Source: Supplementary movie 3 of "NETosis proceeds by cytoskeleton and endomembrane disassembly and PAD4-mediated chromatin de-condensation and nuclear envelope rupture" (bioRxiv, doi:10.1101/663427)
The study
The authors film human and mouse blood neutrophils and neutrophil-like human cells (HL-60 differentiated with DMSO, dHL-60) at high resolution after stimulating NETosis, the process in which neutrophils can expel their DNA as extracellular traps. They ask which cellular events occur and when. Not every stimulated cell completes the process.

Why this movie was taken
It is part of the basic description of stimulated dHL-60 cells, with attention to the cell periphery in DIC. Greyscale is DIC (contrast depends on refractive index differences); red is SiR-DNA, a live far-red DNA stain, imaged by spinning-disk confocal. One plane, 3 µm above the coverslip, every 1 min. Left panel: wider view, scale bar 5 µm; right panel: zoom of the left, scale bar 2 µm. The printed clock runs from -4 to 116 min; its zero is a cell event chosen by the authors, not the drug addition. Ionomycin (4 µM, a calcium ionophore) is added when its label appears.

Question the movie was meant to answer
Does the appearance of the cell periphery in DIC change after ionomycin, and if so when and how, relative to any change in the DNA?

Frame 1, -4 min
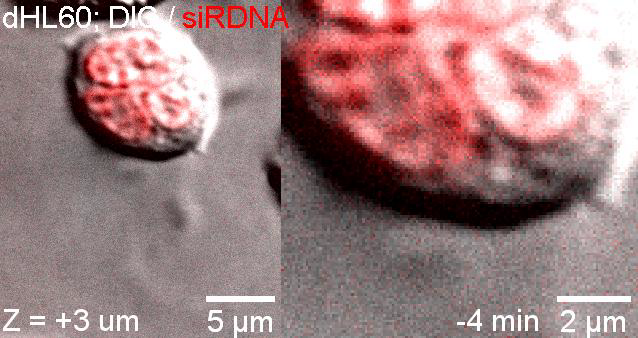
This is a single neutrophil-like dHL-60 cell, roughly 10 µm across, before stimulation, since the ionomycin label has not yet appeared. Its plasma membrane is backed by an actin cortex that normally holds the surface taut and drives crawling and phagocytosis. Inside, granules surround a lobed nucleus, whose lamina and packed chromatin keep the DNA confined. Ionomycin will let calcium flood the cytosol. In other work on neutrophils, high calcium activates PAD4, which citrullinates histones, and calpain, and together they decondense the nucleus [PMC6817590]. The movie asks whether the cell's edge changes too, and whether it does so before or after the DNA.

For now the cell looks intact. SiR-DNA is confined to several lobes or folds filling much of the cell. The rims and strands over the lobes are mainly DIC relief, from chromatin, the lobe borders or granules above and below, so they say little about how the DNA itself is packed. A thin band of granular cytoplasm separates the nucleus from the surface. The cell margin is smooth and continuous, with no blebs or shed vesicles along the enlarged edge; the short projections on the opposite flanks are probably small ruffles or retraction fibres. That smooth edge and compartmentalised DNA are the baseline.

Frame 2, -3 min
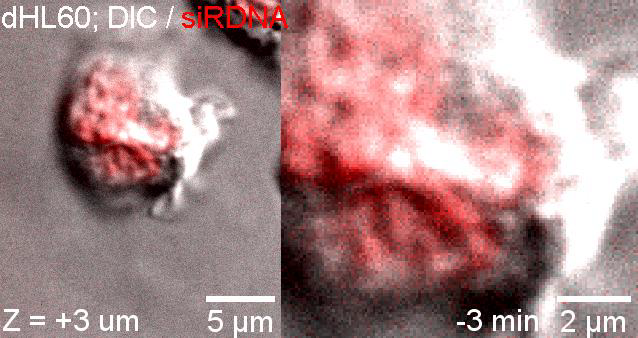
The cell is now crawling and ruffling: within a minute its nucleus has moved about 2.7 µm away from the neighbouring cell behind it, and folded, sheet-like protrusions stand a few micrometres out from one flank while the opposite side stays rounded. This is probably Arp2/3-driven actin polymerisation pushing the membrane outward, with adhesions to the coverslip providing grip, as in motile neutrophils. No ionomycin label has appeared, so the activity is best read as spontaneous motility. Baseline therefore includes a moving cell with a dynamic edge, and ruffling or shape change alone cannot later count as a response to the drug.

The nucleus has changed shape too. SiR-DNA now lies in a larger and a smaller mass separated by an oblique groove, probably because cytoskeletal forces rotate and bend the flexible lobes as the cell moves, bringing different parts into this single plane. The DNA remains confined, with none visible in the protrusions, so nothing suggests chromatin release. The rest of the margin looks softer, which may partly reflect a focus shift.

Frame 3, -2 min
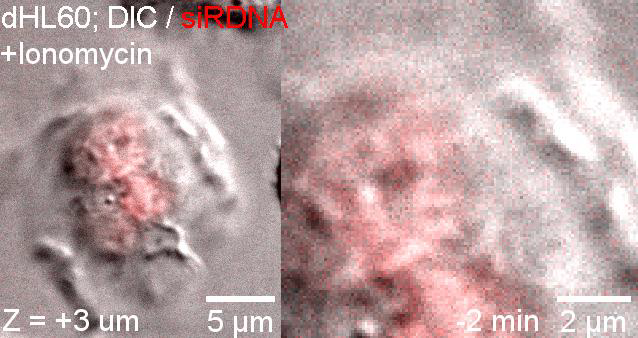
With ionomycin now present, the cell has spread and is ruffling around much of its circumference while still advancing, its nucleus carried another 3.5 µm or so in the same direction. The compact body with protrusions on one flank now has a broad, low-contrast skirt, with curved folds standing several micrometres from the nucleus on several sides. Calcium entry is a plausible driver: in other work on neutrophils, it activates calpain, which cuts membrane-cortex linkers such as ezrin and frees wrinkled membrane for spreading [PMC6471475], while Rac and Arp2/3 push actin sheets outward. Since crawling and ruffling had already begun, spontaneous spreading remains possible.

The nucleus now shows at least three lobes clustered centrally, and SiR-DNA is dimmer in this plane, probably because the cell has flattened and splayed the lobes against the coverslip; a focus shift during drug addition could add to this. No DNA lies out among the ruffles, so the periphery has changed without visible DNA release. The folds are continuous sheets, and I see no clear shed vesicles.

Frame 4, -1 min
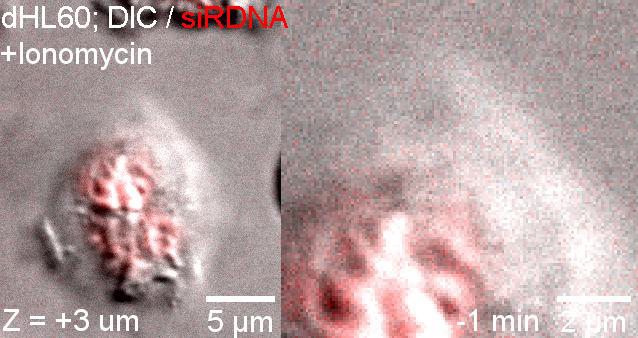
The cell has lost most of its ruffles along the enlarged flank, keeping a broad, smooth skirt that reaches a few micrometres beyond the nucleus, and it has carried its nucleus forward again by roughly 3 µm. The upright folds seen a minute ago are gone, and the margin fades softly into the background. Probably the folds have flattened into a thin lamella lying below this plane. Ruffles normally turn over within a minute or so, but calcium could also remove their support: in other work it activates gelsolin, which severs actin filaments. Some folds persist on the opposite flank and beside the lower lobes, so any loss of actin support is not evident everywhere. I see no separate vesicles in this plane.

The nucleus remains lobed, with an upper mass separated by a groove from the lower lobes. The strands and rims over it are mainly DIC relief, crisper than a minute ago through lobe movement or focus, and SiR-DNA stays within the lobes. The edge is again changing while the DNA stays confined.

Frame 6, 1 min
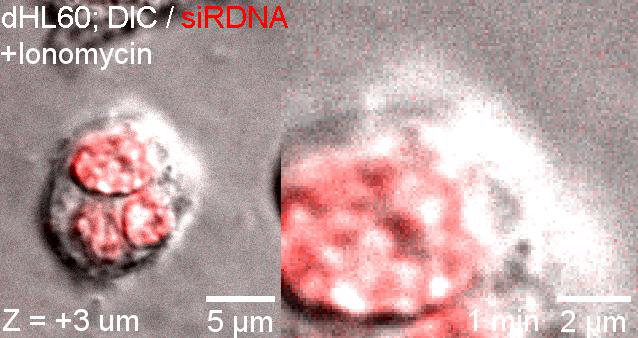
The cell stops crawling, withdraws its ruffles and skirt and begins to round up; it is also starting to shed membrane. By 0 min most of the sheet-like folds had gone, and a minute later the cell is a compact oval about 11-13 µm across, with a thicker, high-contrast edge. Actin disassembly fits best: in these cells it always precedes microvesicle shedding, the event the authors use as time zero [PMC7502743]. Myosin II contraction could contribute; actin is unlabelled here.

In this plane, 3 µm up, I see only haze along the bright flank. The authors' companion recording of this same cell at the coverslip shows small vesicles scattered outside its margin at 0 min and more by 1 min, where the skirt had lain. They rest on the glass, so this plane largely misses them.

The nucleus now shows three rounded, smooth-edged lobes, one large and two smaller. Rounding makes the cell taller: at the coverslip its DNA profile shrinks as the lobes lift, so this plane cuts deeper through them and their outlines sharpen. SiR-DNA remains confined, and the mottling over the lobes is mainly DIC relief, so I would not call this decondensation. Small round bodies beside the large lobe are probably vacuoles or granules.

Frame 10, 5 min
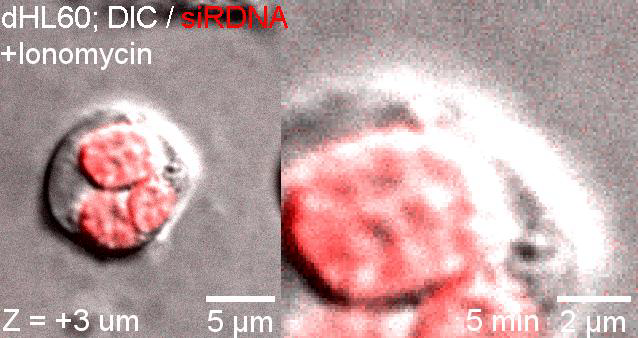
The cell is finishing its microvesicle shedding and rounding up, though one blunt corner remains on the flank beside the granules. The uneven lower edge persists for the first two to three minutes, with small projections and fragments there, and is almost clean by 5 min. These fragments are probably shed membrane: in the companion recording of this same cell at the coverslip, vesicles around it become dense by 2-3 min and then stay put with no obvious further increase. So shedding is brief, and mostly below this plane. A smoother margin fits a cortex that no longer supports protrusions, although contraction or swelling could contribute.

The cytoplasm has become clearer away from the nucleus, with dark granules or vacuoles left mainly on one flank. Granule exocytosis, which calcium triggers in neutrophils, or granule redistribution could explain this.

SiR-DNA stays inside three closely packed lobes. Their mottled relief softens between 4 and 5 min, but this is mainly a DIC change, and vacuole-like bodies beneath the nucleus are clearing at the coverslip at the same time. It is therefore weak evidence of chromatin loosening. The edge clearly changed first.

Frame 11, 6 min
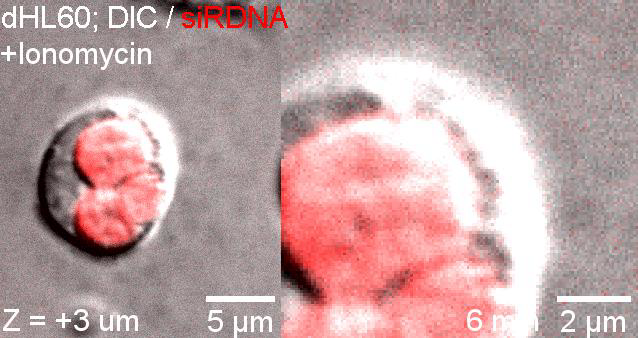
The cell finishes rounding in this minute: the blunt corner still present on one flank at 5 min has been drawn in, and the outline is now an even oval about 10 by 11-12 µm. Probably the last adhesion or cortical support there gave way, letting membrane tension smooth the surface. The margin is continuous, with no new vesicle or bleb outside it in this plane.

The nucleus now sits closer to that flank, squeezing the granular cytoplasm into a thin strip and leaving clearer cytoplasm opposite. Withdrawal of the corner explains much of this, though the nucleus may also have shifted.

The nucleus looks smoother too: the fine DIC relief over the lobes has fallen to about half its strength at 4 min. Chromatin becoming more homogeneous would do this, but so would the loss of vacuoles and folds above or below the nucleus as the cell lifts and rounds. The SiR-DNA display is too saturated to tell them apart, so loosening is possible, not shown. The lobes remain distinct and DNA stays within them, so the nuclear boundary is probably still holding.

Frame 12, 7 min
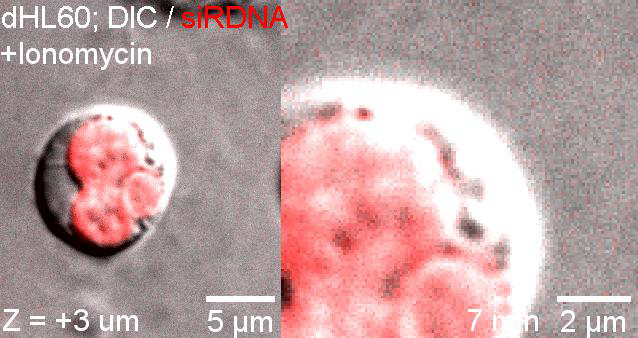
The cell has rounded further, from an oval about 10 by 11.5 µm to nearly 10 by 11 µm, as the flank beside the large lobe drew in by roughly half a micrometre. The surface probably still lacks local support for protrusions, so membrane tension evens it out; contraction would look similar. No vesicle is distinct outside the margin in this plane.

The clear cytoplasm has lost much of its remaining grain, while separate dark granules or vacuoles stand out between the nucleus and the opposite flank. Granule redistribution, fusion or exocytosis could explain this.

The nuclear lobes have shifted slightly: the third is now a rounded body with a clear rim, while the other two look more continuous across their groove. The relief over the nucleus stays about as low as a minute ago, so the sharp smoothing at 4-6 min has not continued; whatever caused it was tied to the minutes when the cell rounded. SiR-DNA remains essentially confined; faint signal over granules is not enough to suggest release.

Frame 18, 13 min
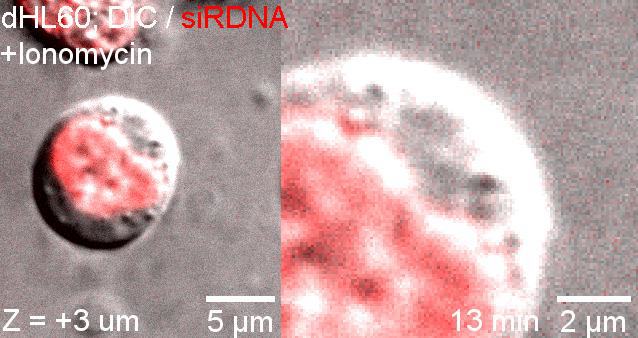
The nucleus is losing its lobed outline: three lobes at 7 min drew together into a heart-shaped cluster by 9 min, the grooves shallowed by 10-11 min, and by 13 min SiR-DNA fills one compact mass with a slight notch. In other work on NETosis, lobes merge and become less distinct as the lamin layer fails and chromatin swells [PMC6138659]. Here the nuclear profile does not grow in this plane, so loss of outside constraint is the simpler reading, and lobes overlapping as the nucleus turns could contribute, since it has also moved into the formerly clear cytoplasm. Relief inside the nucleus persists at about its 7 min strength, so it is not yet uniform, and DNA remains confined.

The cytoplasm on the granule-rich flank has widened as the lobes withdrew, and granules or vacuoles rearrange there from minute to minute.

The cell stays round, about 10.5 by 11 µm. Its margin gains only a slight corner by 13 min, with faint haze outside it at 10 min. The small bodies at 10 and 11 min drift through the medium and are not evidence of new shedding; the vesicles the cell shed earlier lie below this plane, on the glass.

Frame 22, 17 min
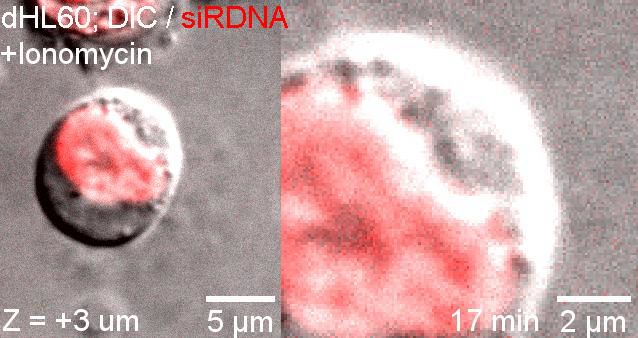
The cell holds its smooth, near-spherical shape while its interior keeps reorganising. The slight corner at 13 min has been drawn in, consistent with membrane tension smoothing a surface that has stopped building protrusions.

The nucleus has moved roughly half a micrometre from the lower flank, leaving wider, clearer cytoplasm there. On the opposite flank, granules or vacuoles change from separate dots to short rods or chains and back within minutes. They may be clustering, fusing or tumbling through the plane.

The nucleus has lost most of its small dark holes, leaving one broader gap, and its relief has softened a little further. This fits chromatin becoming more homogeneous, though rotation or focus could contribute. The nucleus remains kidney-shaped with a clear notch, so rounding has not progressed since 13 min, and DNA stays confined.

The neighbouring cell develops a ragged fringe by 15 min, with fragments beside it. Small bodies near our cell at 16 min are gone by 17 min; they could come from that neighbour and do not count as shedding from ours.

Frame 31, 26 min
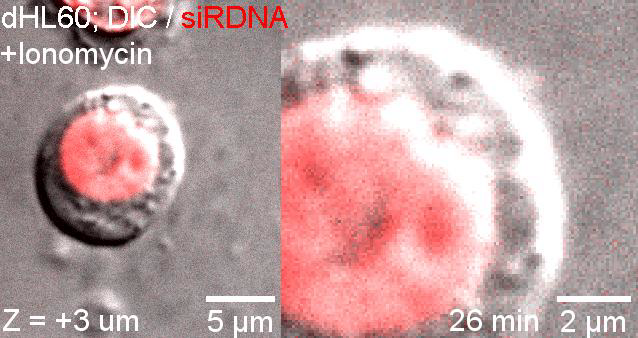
The nucleus now rounds, going from notched to nearly circular and about 7 µm across. The notch flattens into a straight edge by 18 min, and the remaining corners draw in more slowly, mostly between 24 and 26 min. Loss of lamina or cytoskeletal constraint, letting chromatin pressure act evenly, would explain this; nuclear rotation could help but is less likely to give a circle this regular. The nuclear profile shrinks slightly as it rounds, from about 45 to 40 µm², so this is a change of shape, with no swelling in this plane. Relief inside the nucleus keeps falling, apart from a central slit and a spot near one edge, so loosening of chromatin is better supported but incomplete. The sharp DNA border suggests the envelope still confines it.

The cytoplasm is also reorganising: fine grain fills the formerly clear flank from about 22 min, and vacuole-like bodies line the rounded nucleus by 26 min. Granules may be redistributing now that the nucleus has drawn away, or membranes may be breaking into vesicles, as reported for the ER in NETosis.

The cell neither swells nor ruptures. Faint irregularities appear at its edge, with no sign of a second round of shedding.

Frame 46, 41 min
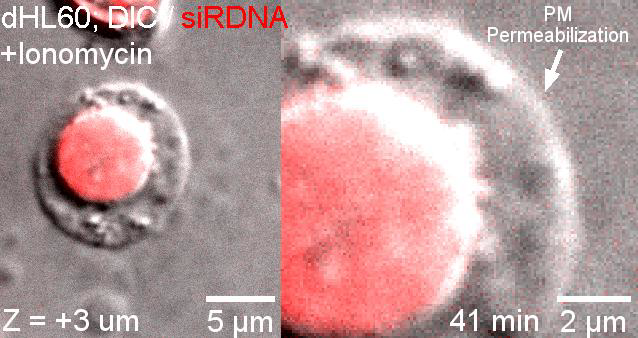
The cell has now lost its plasma membrane barrier, abruptly. Its margin keeps strong DIC relief through 39 min, thins on the enlarged flank at 40 min, and by 41 min is a faint outline around cytoplasm that nearly matches the medium. The authors label this permeabilization at 40 min, and it fits soluble protein leaking out and medium entering, which erases the refractive index difference. A focus shift is unlikely because the nucleus stands out more sharply. The cell widens only slightly, from about 10.8 to 11.3 µm, and the outline persists, so the membrane probably leaks through pores or small tears. Granules or vacuoles remain inside, some clustered on two flanks.

The nucleus changed earlier and more slowly: its relief falls gradually and the central slit shrinks without closing, leaving a nearly smooth disc by 41 min. Its border stays sharp and its size constant, about 7 µm across, so the nuclear boundary or cohesive chromatin still holds DNA. Permeabilization thus follows most of the visible nuclear smoothing but precedes any visible DNA escape.

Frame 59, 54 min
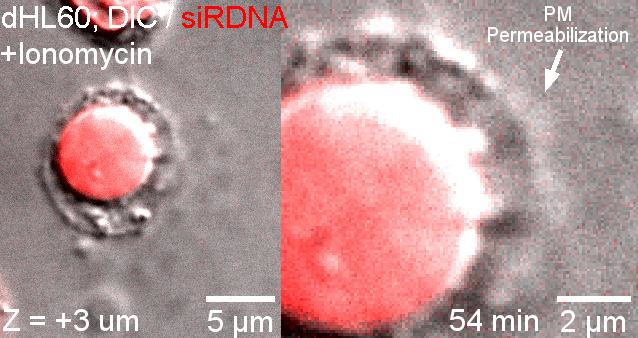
The permeabilized cell is now deflating around an intact-looking nucleus. Its DIC relief finishes fading and its margin draws in mostly between 41 and 43 min, then changes slowly, leaving the cell about 1 µm narrower by 54 min. Having leaked soluble protein, it probably lacks the osmotic pressure that held the membrane out, so the envelope slackens; shrinkage of a leftover cytoskeletal gel could also contribute. The continuous outline seen at 41 min becomes faint and uneven on the arrowed flank, which fits further membrane breakdown, though a small focus change could soften it too.

Granules or vacuoles, too large to leak out, now crowd into a narrower, lumpier rim and shift between frames. A small body lies just outside the lower margin at 54 min, probably drifting past.

Inside the nucleus, the central slit shrinks to a small gap by about 43 min and its last trace fades only around 47-50 min, leaving a nearly uniform disc with one small refractile spot that has no matching SiR-DNA peak. The nucleus stays round, about 7 µm across, with a sharp border, so plasma membrane leakage has not been enough to release visible DNA in the following 13 min.

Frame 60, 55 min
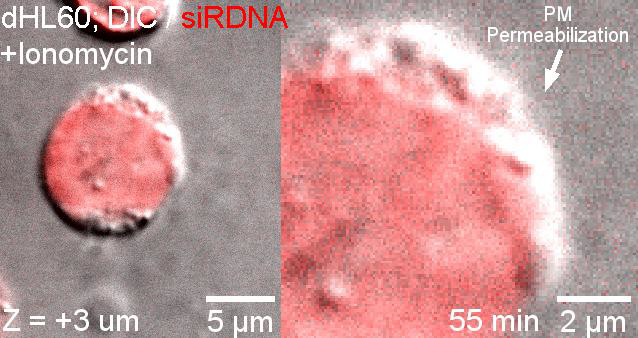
The nucleus gives way within this one minute, and its DNA expands into the cytoplasm. SiR-DNA filled a sharp 7 µm circle at 54 min; now it reaches nearly to the cell margin on most sides, about 9.5 µm across, and is dimmer and patchier, as expected if the chromatin is diluted. After such slow loosening, so fast a change suggests sudden rupture of a weakened envelope and lamina, with swollen chromatin pushing outward. The envelope itself is unlabelled, so rupture is inferred.

The expanding chromatin probably sweeps granules or vacuoles into caps at the upper and lower rim and presses on the slack membrane. The cell's edge regains strong DIC relief, probably because dense chromatin now lies against it; a focus shift may contribute but would not explain the DNA's new extent. Resealing seems less likely.

No DNA is visible outside, so the membrane, although permeabilized about 14 minutes earlier, still retains chromatin.

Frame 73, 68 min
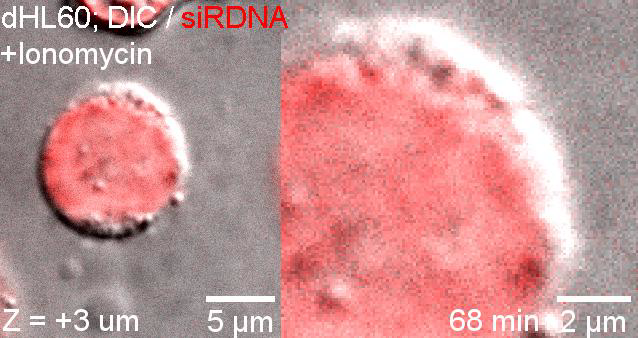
The ruptured nucleus's chromatin has settled into a stable mass that nearly fills the cell, so the burst at 55 min was followed by retention rather than continued escape. The same dim patches and embedded granule-like or vesicle-like bodies stay almost fixed within the SiR-DNA for 13 minutes. That suggests an entangled chromatin gel rather than a freely mixing fluid.

The cell widens gradually by about 0.3-0.5 µm, and the DNA's edge follows on the enlarged flank. Slow swelling of the chromatin against the slack membrane is a plausible cause, although a small focus change could contribute. In the upper granule cap, the separate grains form a tighter row by about 59-62 min and SiR-DNA reaches between some of them, consistent with chromatin packing them against the rim.

The margin remains continuous, with no DNA visible outside, so a leaky membrane, perhaps with residual cortex, can still hold chromatin. A small body sits against the lower flank at 68 min, after hazy bodies appeared nearby; it probably drifted in and is no evidence of renewed shedding.

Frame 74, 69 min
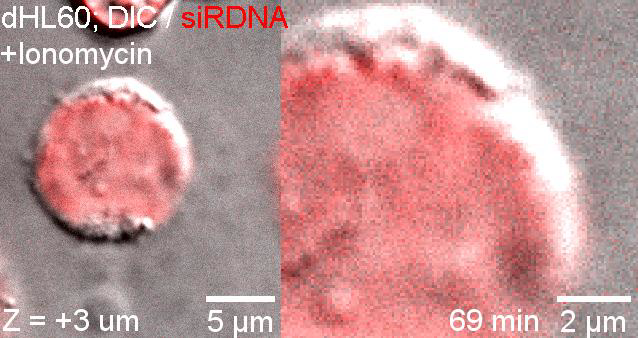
The cell breaks its 13-minute standstill: chromatin and margin expand together, widening the cell by roughly 1 µm in one minute, against about 0.3-0.5 µm over the whole preceding interval. The likeliest cause is that the slack membrane, or residual cortex under it, has yielded locally, letting the compressed chromatin gel swell outward. A focus shift is unlikely, since the neighbouring cell looks the same before and after.

The flank opposite the enlarged one has lost its crisp, dark edge; SiR-DNA now reaches an uneven border there with tiny projections, which may be displaced vesicles or membrane folds rather than a tear. On the enlarged flank the margin bulges outward and SiR-DNA extends into its lower part, while the dark spot inside becomes broader and more diffuse. The granule caps persist at the upper and lower rim.

SiR-DNA looks slightly dimmer and patchier, consistent with dilution. No DNA clearly lies beyond the margin, so this may be the onset of membrane rupture, but release is not yet shown.

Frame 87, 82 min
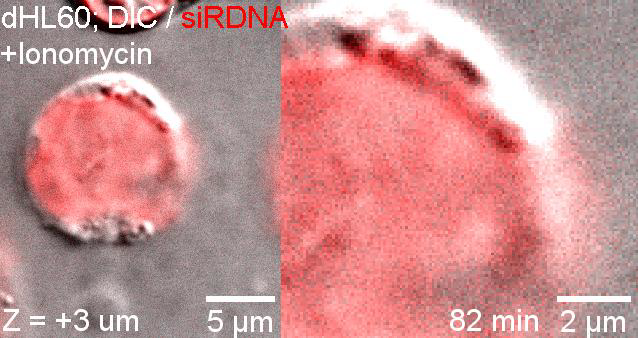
The cell is now probably starting to release its DNA through a local breach in the plasma membrane. On the lower part of the enlarged flank, the strong DIC rim fades from about 73-76 min, and SiR-DNA spreads across it. By 82 min the rim ends abruptly, and a soft DNA fringe lies up to about a micrometre beyond its former line. Swollen chromatin probably pushes out where membrane and residual cortex have failed; in other work chromatin swelling is the force that ruptures the membrane [PMC6138659]. A very thin, stretched membrane over a bulge could look similar, and focus blur should not affect one flank alone.

Just inside this site, a dim gap in the SiR-DNA widens, mainly after 78 min, consistent with chromatin thinning as it moves outward. The cell widens by roughly a micrometre, gradually rather than in another burst. Elsewhere the chromatin and both granule caps stay largely in place, so the gel remains cohesive.

The opposite flank, uneven at 69 min, smooths and shifts outward by the better part of a micrometre with no DNA beyond it, so the membrane there still contains the gel.

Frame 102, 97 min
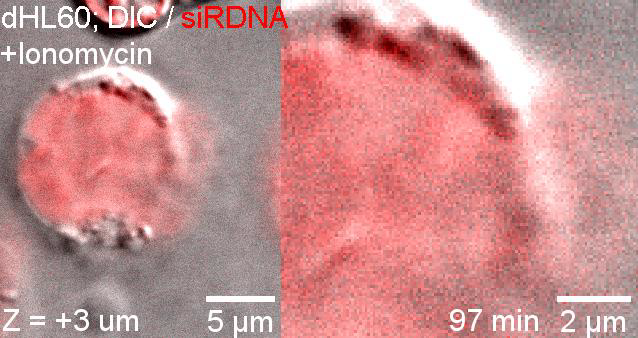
The cell is now releasing DNA outside its former boundary, which supports the breach I called probable at 82 min. On the enlarged flank, the soft SiR-DNA fringe grows into a diffuse halo reaching roughly 2-3 µm into the medium by 97 min. No DIC margin bounds the halo, so a thin, stretched membrane now looks less likely, and focus blur would not affect this flank alone.

Release is gradual, with the halo becoming clearer from about 87-90 min. Probably the swollen, entangled chromatin loosens and creeps through the gap, unlike the sudden nuclear expansion at 55 min. The thick rim beside the gap draws back by about half a micrometre and DNA spreads past its end, suggesting that the opening is widening.

Most DNA still remains inside, dimmer near the breach, while both granule caps persist. The opposite margin stays defined and shifts outward by roughly half a micrometre, through continued swelling or slight displacement of the cell. Small bodies that appear beside it at 87 min are gone by 90 min and are not evidence of shedding.

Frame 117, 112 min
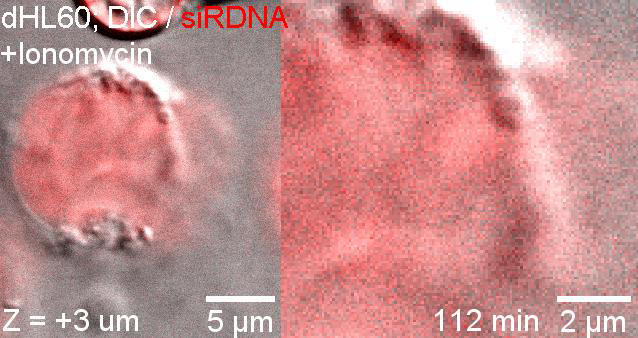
The cell keeps releasing DNA through the same flank. The SiR-DNA halo grows from about 2-3 µm to roughly 4 µm beyond the former margin, gradually rather than in a burst, and spreads upward beside the thick rim. Its dim, rounded front suggests a cohesive, swelling chromatin gel rather than loose strands. That shape also makes me less sure than at 97 min that no stretched membrane covers it, although I still see no distinct DIC margin.

The rim bordering the gap now splits: from about 104-107 min its end flares into the medium as a roughly 1 µm flap, while a thinner bright line stays against the chromatin. Emerging chromatin is probably prying torn membrane, perhaps with residual cortex, away from the cell body.

Most DNA remains inside, and both granule caps persist. The opposite margin shifts outward by about half a micrometre and looks softer, through slow swelling, displacement or focus; no DNA clearly escapes there.

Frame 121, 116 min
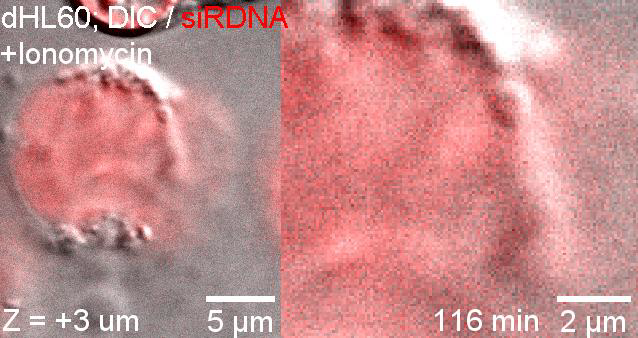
The cell's DNA release has slowed or paused. The SiR-DNA halo still reaches about 4 µm beyond the former margin, with no clear advance in four minutes, and the chromatin inside keeps nearly the same bright and dim patches. An entangled gel that has relaxed most of its swelling pressure would behave this way, though the halo has advanced in small steps before and four minutes may be too short to show growth.

At the breach, the flap and the thinner rim against the chromatin stand slightly more clearly apart, consistent with membrane remnants still being pried away. The opposite margin looks fainter at 116 min, but with no DNA clearly outside it, focus is as likely as weakening.

The movie therefore ends with partial, one-sided release: the periphery changed first, the nucleus smoothed and rounded, the membrane leaked, chromatin burst into the cytoplasm, and only later escaped. Vesicle shedding came at the start, around 0-3 min, and is seen clearly only in the companion recording of this cell at the coverslip, where the vesicles still surround it at the end.

